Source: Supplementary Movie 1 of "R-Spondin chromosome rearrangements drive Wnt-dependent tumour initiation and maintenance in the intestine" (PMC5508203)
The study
The authors use doxycycline-inducible CRISPR/Cas9 in transgenic mice to recreate Rspo2 and Rspo3 gene fusions found in colorectal cancer, and test what these do in intestinal organoids and in the mouse intestine. R-spondins are secreted proteins that potentiate Wnt signalling.

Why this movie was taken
It is the unedited reference in a set of four movies comparing "WT" and Ptprk-Rspo3 fusion organoids with and without added R-spondin. It shows mouse small-intestinal organoid culture never given doxycycline ("WT", so Cas9 was not induced), embedded in Matrigel, in complete ENR medium (EGF, Noggin, R-spondin). Single panel, greyscale transmitted light, with no fluorescent marker. Live imaging on a Nikon Biostation at 37 °C and 5% CO2, one image per hour for 72 h, starting 24 h after plating. No clock or scale bar is visible in the frames supplied.

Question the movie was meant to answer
How do the size and shape of an unedited organoid behave over three days in complete medium, as a baseline for the other conditions?

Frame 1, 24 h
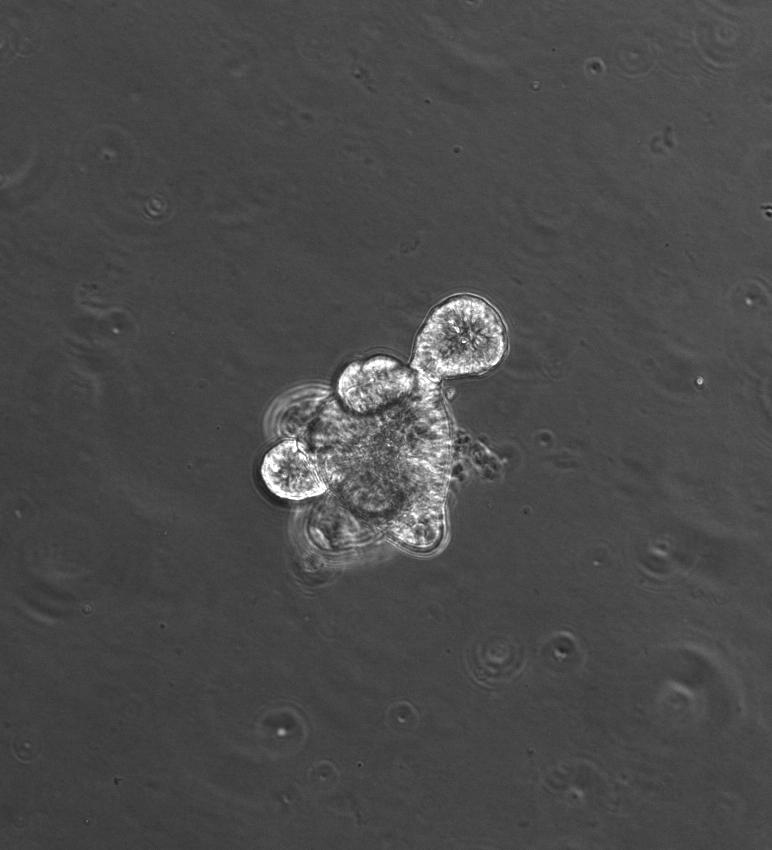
This intestinal organoid is a closed, single-layered epithelium that builds its own crypts, with the apical side facing a central lumen and the basal side facing the Matrigel. In such cultures, Lgr5+ stem cells and Paneth cells occupy the buds, while differentiated enterocytes and secretory cells line the central, villus-like body and die into the lumen. Paneth cells supply Wnt, EGF drives proliferation and Noggin blocks BMP. R-spondin binds Lgr4/5 and restrains RNF43/ZNRF3, the ligases that clear Frizzled from the surface, so stem cells stay responsive to Wnt. Normal mouse epithelium depends on added R-spondin; this unedited culture receives it, setting the baseline for asking whether a Ptprk-Rspo3 fusion removes that need.

One day after plating, the organoid is already patterned, probably because it grew from a fragment that kept crypts or rebuilt them quickly. About half a dozen buds surround the body, some out of focus above or below it. The largest is a rounded crypt on a narrow neck, its columnar cells converging on a small lumen; a short bud opposite looks earlier in outgrowth. The dark, grainy centre probably combines tissue thickness with shed cells. Stem and Paneth cells cannot be identified without markers, and a single frame cannot show growth.

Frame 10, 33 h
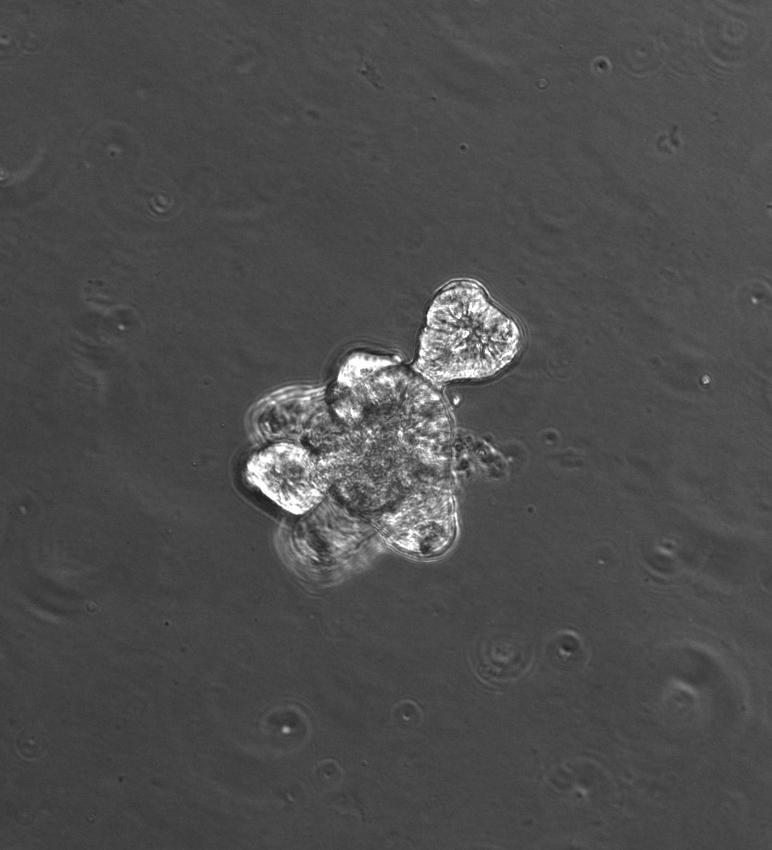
The crypts are driving growth. Over nine hours the buds push outward while the central body changes little in size, as expected if R-spondin-sustained Wnt signalling and EGF keep division concentrated in the buds; individual divisions are not resolved here.

The largest crypt also appears to be starting fission. Its smooth round tip broadens, is notched by 30 h, and is two-lobed by 33 h, still on one narrow neck. Its columnar cells now converge on a wider, branching centre, so the lumen may be dividing too. In other work on mouse crypts, fission begins at the base, where stem cells lie between stiffer, more adhesive Paneth cells; that arrangement probably applies here but is unmarked. A buckle or a turn of the bud could look similar, so the lobes need to persist and separate.

The short bud opposite elongates, and its out-of-focus neighbours enlarge. The bud beside the large crypt's neck instead loses its distinct outline against the body, perhaps by tilting or being partly reabsorbed.

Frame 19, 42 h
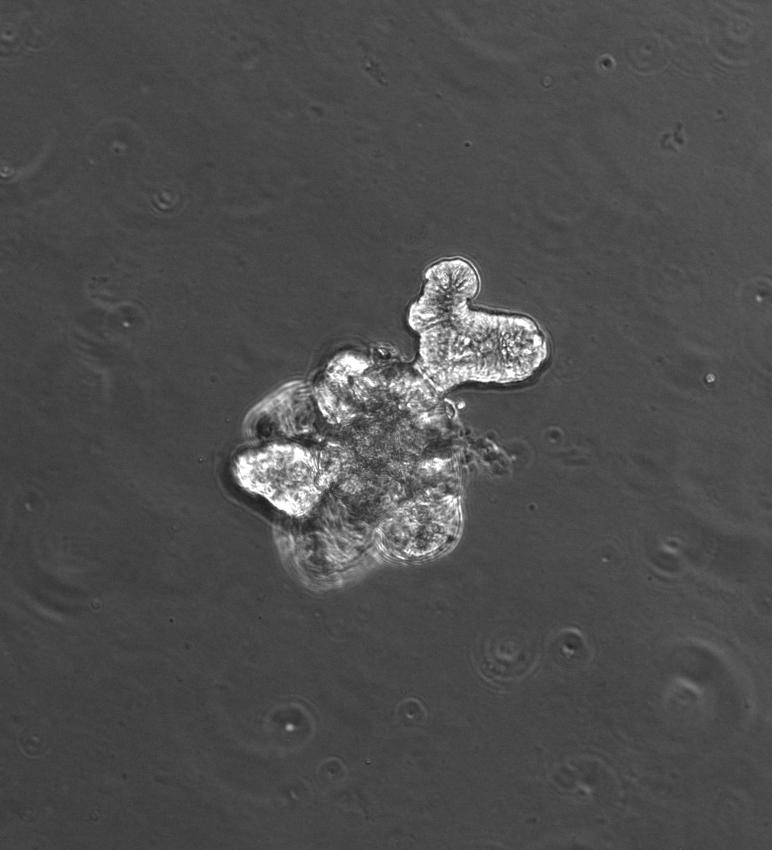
The large crypt is now completing the branching that earlier looked like early fission: its two lobes have persisted and separated, which makes a passing buckle or a turn unlikely. The notch is clear by 36 h, and by 42 h two arms diverge at a wide angle from one shared neck. The tips have advanced while the cleft has moved inward, so growth and folding probably both contribute.

The daughters are unequal. One is broad and elongates mainly after 39 h; the other is narrower, with a waist below a rounded tip where columnar cells converge on a small lumen, and a bulge on its flank that could be a further bud. Each arm presumably inherited stem and Paneth cells, though only continued growth would support this without markers.

The bud opposite the large crypt and another low on the body swell more modestly. The bud beside the neck again has a distinct outline, so tilting or focus explains its earlier fading better than reabsorption. The dark centre persists, consistent with continued shedding into the lumen.

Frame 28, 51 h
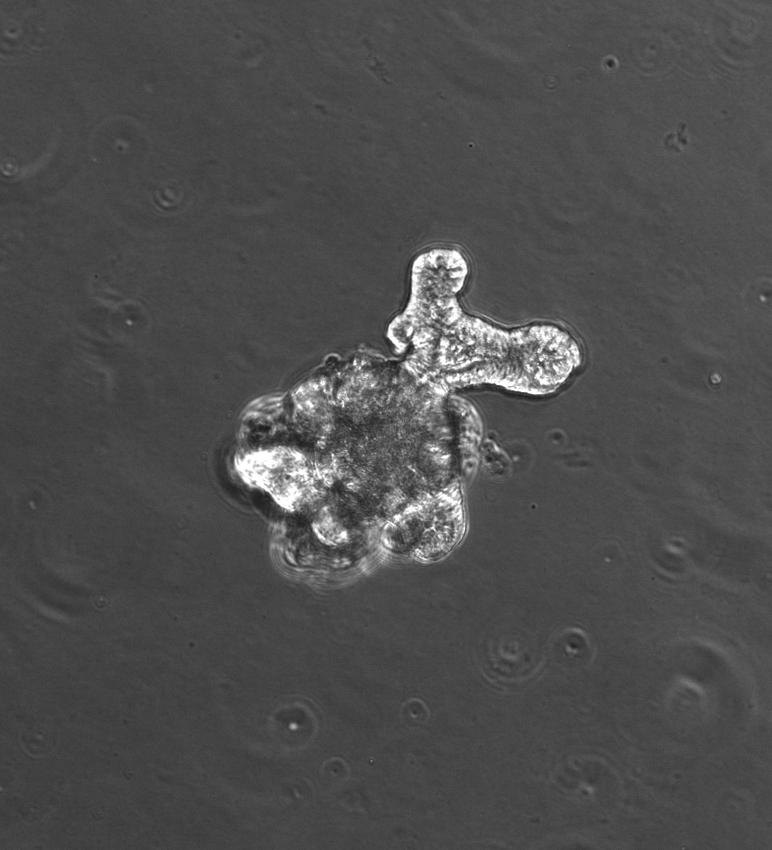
The daughter crypts are now maturing into separate crypt-like arms, each with a rounded tip on a narrower stalk. The broader arm extends most and from about 45 h gains a waist behind its tip; the other gains little length but slims and straightens. Columnar cells lie crosswise along both stalks. Stem and Paneth cells probably stay in the tips while their dividing progeny fill the stalks. Narrowing also requires cells to change shape or rearrange, and in other organoid work actomyosin contractility helps shape such necks.

The flank bulge sharpens into a small hooked bud by 45 h and persists, supporting a third branch, though a fold remains possible.

The shared neck shortens as the body's edge advances toward it, and the dark centre broadens; the body may be swelling with fluid and shed cells and absorbing the neck. The neighbouring bud, still outlined at 42 h, flattens into the body's contour, so the body may now be taking it in as well. A new rounded epithelial rim appears on the body's flank from 48 h, and a compact bud shows low on the body by 51 h; either could be budding or coming into focus.

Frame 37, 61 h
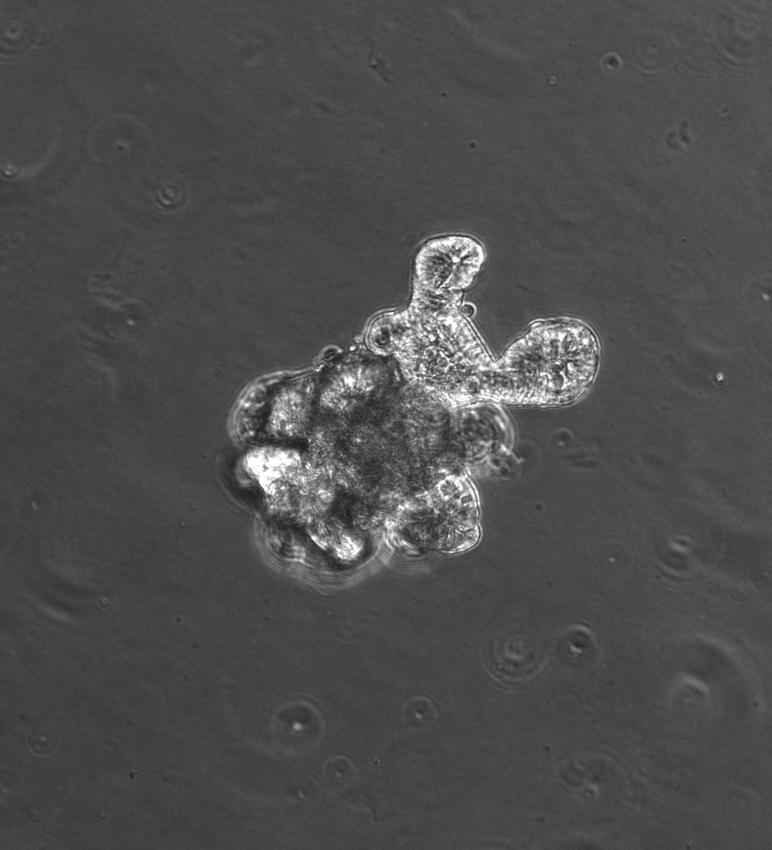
The epithelium is now enlarging its crypt ends while keeping their stalks narrow. The broader daughter's tip swells into a bulb, most clearly after 54 h, and its stalk thins as the cleft between the daughters sharpens. Division near the tip, with contraction or cell rearrangement in the stalk, would produce this, and fluid entering the tip lumen could add to it. The narrower daughter advances modestly, and by 61 h its columnar cells fan around a small lumen in a rounded, bent tip.

The flank bulge grows into a rounded bud with a ring-like wall by 56 h, favouring a third crypt over a fold. The rim on the body's flank also enlarges into a domed outline, supporting budding, though it remains out of focus. The compact bud low on the body persists.

The whole organoid's projected area grows by about an eighth and the body widens only slightly, while the junction between the arms broadens markedly. Swelling of the body alone would therefore not explain how the neck is lost; spreading of the tissue between the arms probably contributes. A small sphere outside the narrower stalk from 56 h could be an extruded cell or bleb.

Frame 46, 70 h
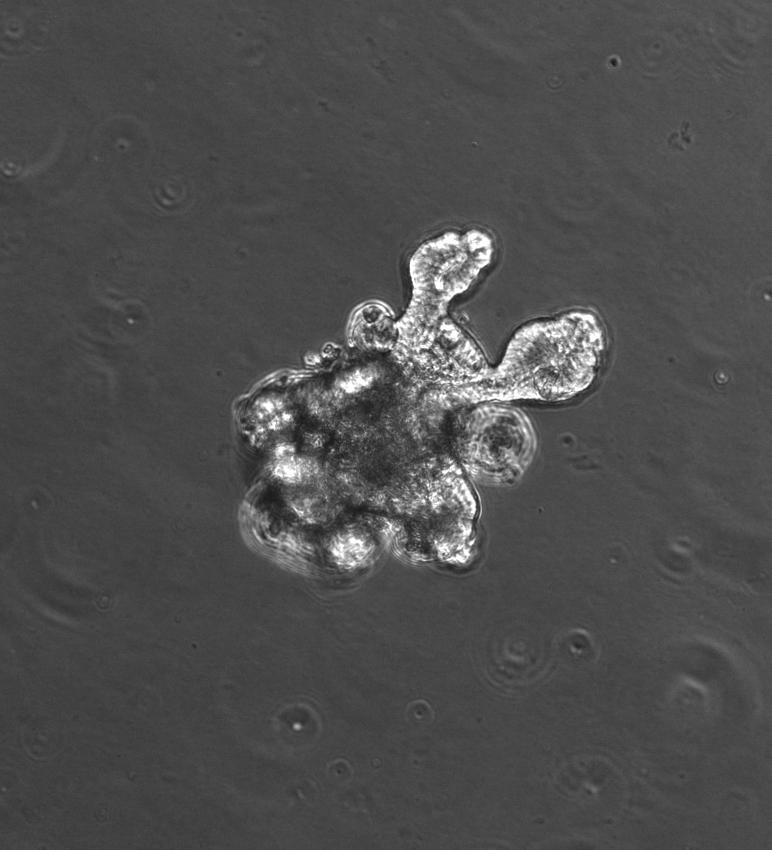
The crypts are now changing shape more than gaining length, while prominence shifts between buds on the far side of the body. Both daughter tips advance only slightly, but their smooth ends become uneven: the narrower one is indented by 67 h and carries a small terminal lobe by 70 h, while the broader one gains shallower bumps. This could be the start of another round of fission, but the bumps are small enough that individual bulging cells, perhaps Paneth cells, could also make them. A focal shift also obscures the tip lumens, so only deepening clefts would support fission.

The bud opposite the daughters, prominent since 24 h, loses its free edge and is reduced by 70 h to a bright patch within the body's contour, either tipping out of focus or being drawn in. Its formerly blurred neighbour, on the side toward the third bud, rounds up in its place.

The third bud rounds up and pinches at its base, with a dark inclusion, possibly shed cells, inside by 67 h. It is clearly a separate outgrowth, though it could be cyst-like rather than a mature crypt. The flank dome protrudes as a rounded bud, strengthening the case for budding, while the lower bud becomes more angular.

The body scarcely expands. Small spheres along its outer edge are probably extruded cells or blebs.

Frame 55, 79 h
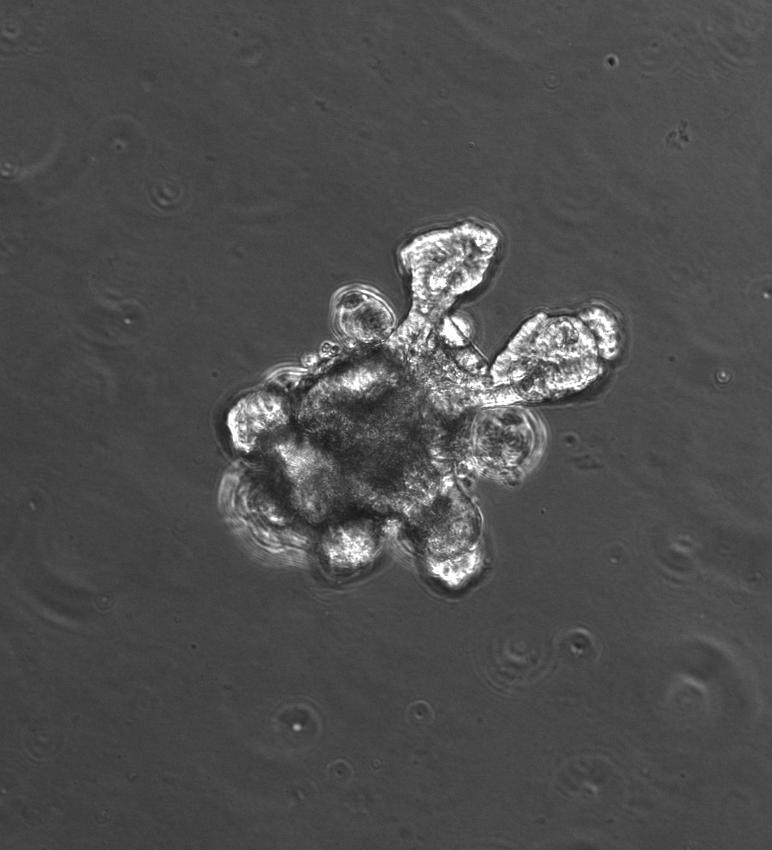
The epithelium is now advancing secondary crypts around the body while the first two remodel their tips. The bud low on the body elongates from about 73 h and gains a bright cap beyond a dark, grainy base. The neighbour that replaced the receding bud opposite the daughters now rounds up and protrudes, partly by coming into focus. Continued R-spondin-supported division probably feeds this, though the body itself scarcely expands.

The daughters diverge. The broader one's bumps consolidate into a distinct terminal lobe behind a cleft by 79 h, strengthening the case for asymmetric fission or budding. The narrower one loses its terminal lobe by 73 h, so that was not stable fission; its end instead flares into a wide, angular tip, which may precede another split.

The third bud swells into a thin-walled sphere, suggesting fluid filling and a cyst-like state rather than a maturing crypt. In the cleft between the daughters, where a small sphere had sat on the narrower stalk since 56 h, a much larger bright sphere is present by 73 h and enlarges. It could be that sphere swelling or new tissue rising into focus: a bleb, extruded cells or a tiny bud.

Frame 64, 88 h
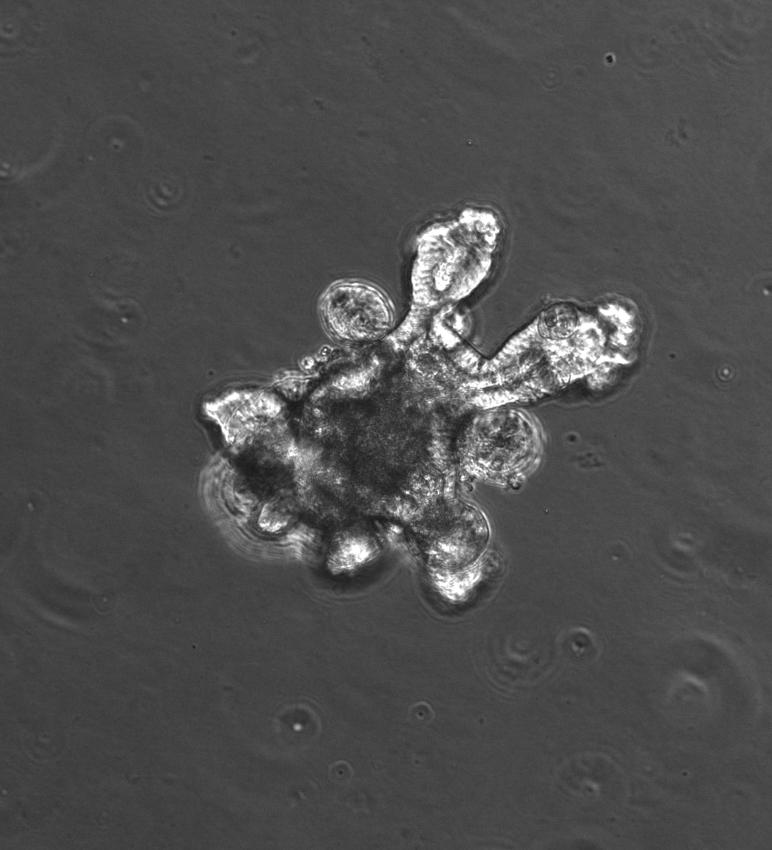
The daughter crypts are lengthening again, and their lumens become easier to follow. In the broader daughter, the former bulb tapers into a longer arm, and from about 83 h two rows of columnar cells flank a dark channel running toward the body. Progeny moving out of the tip probably lengthen and widen this stalk, and an open channel would let shed cells and fluid pass inward, although focus also affects its visibility. A round, sharply bounded structure stands out on this arm's flank by 87 h; it could be shed cells in a pocket of lumen or a small bud seen end-on.

Its terminal lobe stays but becomes ragged instead of separating, so fission remains incomplete. The narrower daughter's flared end slims around a slit-like lumen with one small terminal knob, so the flare I thought might precede a split did not.

The third bud enlarges slightly and its clear interior becomes granular, perhaps as shed cells accumulate, which still fits a cyst. The sphere between the daughters persists without detaching, making a transient bleb less likely. The bud now opposite the daughters, the neighbour that replaced the original one there, becomes angular and extends into a point from about 85 h, while the body hardly grows.

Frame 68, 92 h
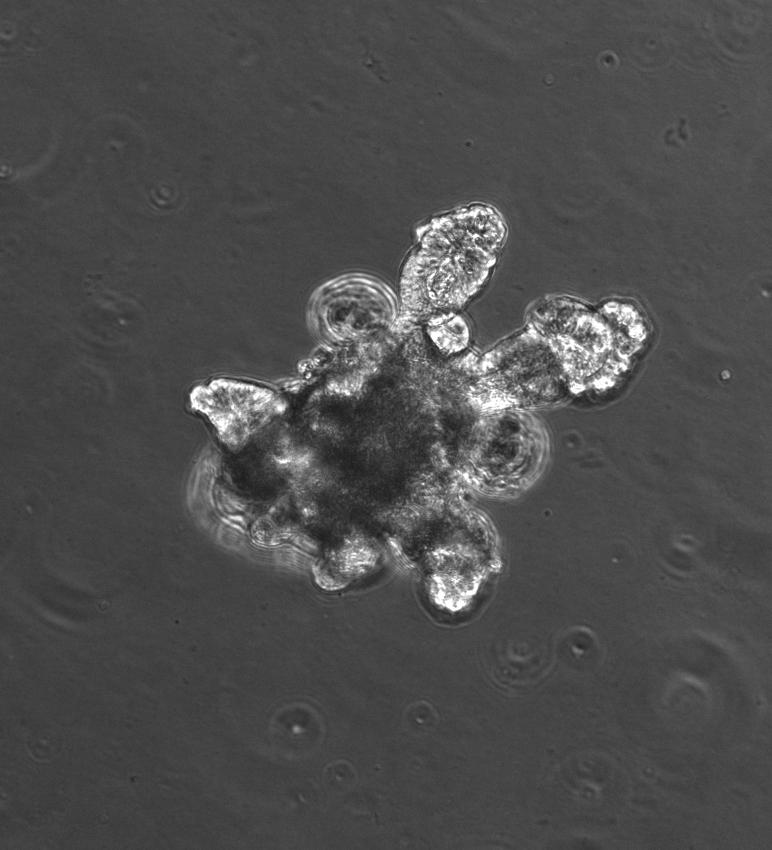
The crypts are still advancing slowly, although most of the apparent change comes at 92 h, when a focal shift reveals other depths of the tissue. The more gradual event is in the small bud low on the body: from about 90 h it puts out a rounded lobe, clearer by 91 h, consistent with division and epithelial bending continuing in a younger crypt. The bud opposite the daughters also extends slightly, and its pointed end becomes blunter.

At the new plane, the broader daughter's terminal lobe is rounded behind a clear cleft, so branching looks more likely than ragged shedding, but the lobe has not separated. Its open channel disappears from view, which need not mean that the lumen closed. The body in the cleft between the daughters now shows a sharp rim around cell-like contents, favouring a small bud or extruded cluster over a bleb; its attachment remains unclear. The two large spheres stay round and cyst-like, while the body barely expands.

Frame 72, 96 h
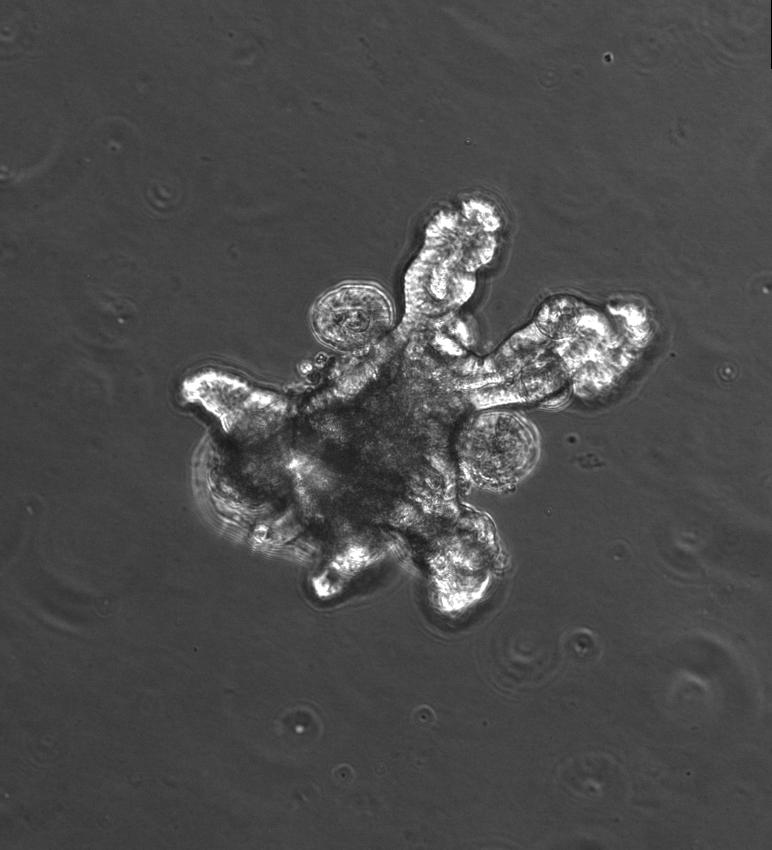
The crypts keep branching and extending to the end of recording. The narrower daughter's tip divides into scalloped lobes, with an indentation on its flank clear by 95-96 h, while its columnar cells still line a slit-like lumen. Another fission is possible, but earlier lobes here did not last. The bud now opposite the daughters lengthens into a tapered arm, and the small lower bud's lobe persists and advances slightly, with a dark spot by 95 h that may be a lumen or dead cells.

The broader daughter's channel reappears from 93 h, so its earlier loss was focal. Its terminal lobe remains attached, and the round structure on its flank persists. By 96 h the body's edge runs unbroken beside the sphere below that daughter, so this sphere may be a closed cyst against the body, making my continuous-bud reading less certain.

Over three days, this unedited epithelium in R-spondin-containing medium grew to about 2.4 times its starting projected area by crypt extension and branching, around a body that widened slowly and took in or overlapped some neighbouring buds. This is consistent with sustained stem-cell activity, though R-spondin dependence needs the withdrawal comparison.

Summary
This organoid is a self-renewing epithelium. In such cultures, R-spondin keeps crypt stem cells responsive to Wnt, their progeny move toward the central body, and differentiated cells die into the lumen. No marker shows those cell types here. At 24 h, several buds already surrounded the body. The largest crypt was notched by 30 h, two-lobed by 33 h and split into unequal arms by 42 h, which is best explained by fission. The arms gained stalks and bulbous tips by 51-61 h. From about 67 h their tips became lobed, but several lobes were transient. Two side outgrowths rounded into cyst-like spheres by about 70-79 h. Not every bud persisted in view: the one opposite the daughters sank into the body's contour or left focus by 70 h, and its neighbour grew into a tapered arm by 96 h. A low bud elongated from 73 h. The core darkened, probably through accumulating shed cells and thicker tissue, and the body widened slowly.

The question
The movie answers this clearly for one organoid, but only partly as a general baseline. In complete medium, this unedited epithelium kept growing for three days and became more branched. Between 24 and 96 h its projected area rose about 2.4-fold and its longest dimension about 1.5-fold. Crypt extension drove the change in shape; the body also widened by roughly 40%, although buds merging with it or lying over it blur its edge. A compact, budded organoid at 24 h became forked by 42 h, long-armed by 70 h and many-armed by 96 h; it did not become one large cyst or visibly collapse. Without a scale bar, absolute size is unknown, and out-of-focus buds limit counting. In the companion movies, an unedited organoid without added R-spondin made no buds and broke into loose round cells between about 39 and 47 h, whereas fusion organoids kept growing and budding with or without it. This fits dependence on R-spondin, but the unedited one began as a smooth sphere and each condition shows only one or two organoids, so replicates are needed.

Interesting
First, two cyst-like spheres sit beside branching crypts (70-96 h). They could be sealed, fluid-filled outgrowths that lack a working crypt niche. Their shape is clear, but their origin and connection are uncertain. Confocal imaging with Lgr5, lysozyme and Ly6a markers, plus luminal dye injection, would test this.

Second, fission is unequal, and later tip lobes appear and disappear. In mouse crypts, fission starts where a cluster of softer Lgr5+ cells lies between stiffer, more adhesive Paneth-rich regions (PMC4922642). Branching here may need a lasting arrangement of that kind, with lobes that lack it regressing. I am confident in the first split but unsure of this mechanism. Lgr5 and Paneth-cell reporters with 3D tracking, or Paneth-cell ablation, could test it.

Third, the narrow neck shared by the daughters at 42 h becomes a broad junction continuous with the body by 70 h. Crypt-base tissue may have been converted into villus-like epithelium. The widening is fairly clear; the fate change is a guess. Lineage tracing with KRT20 staining would test fate, and myosin inhibition would test whether lost contractility widens necks.

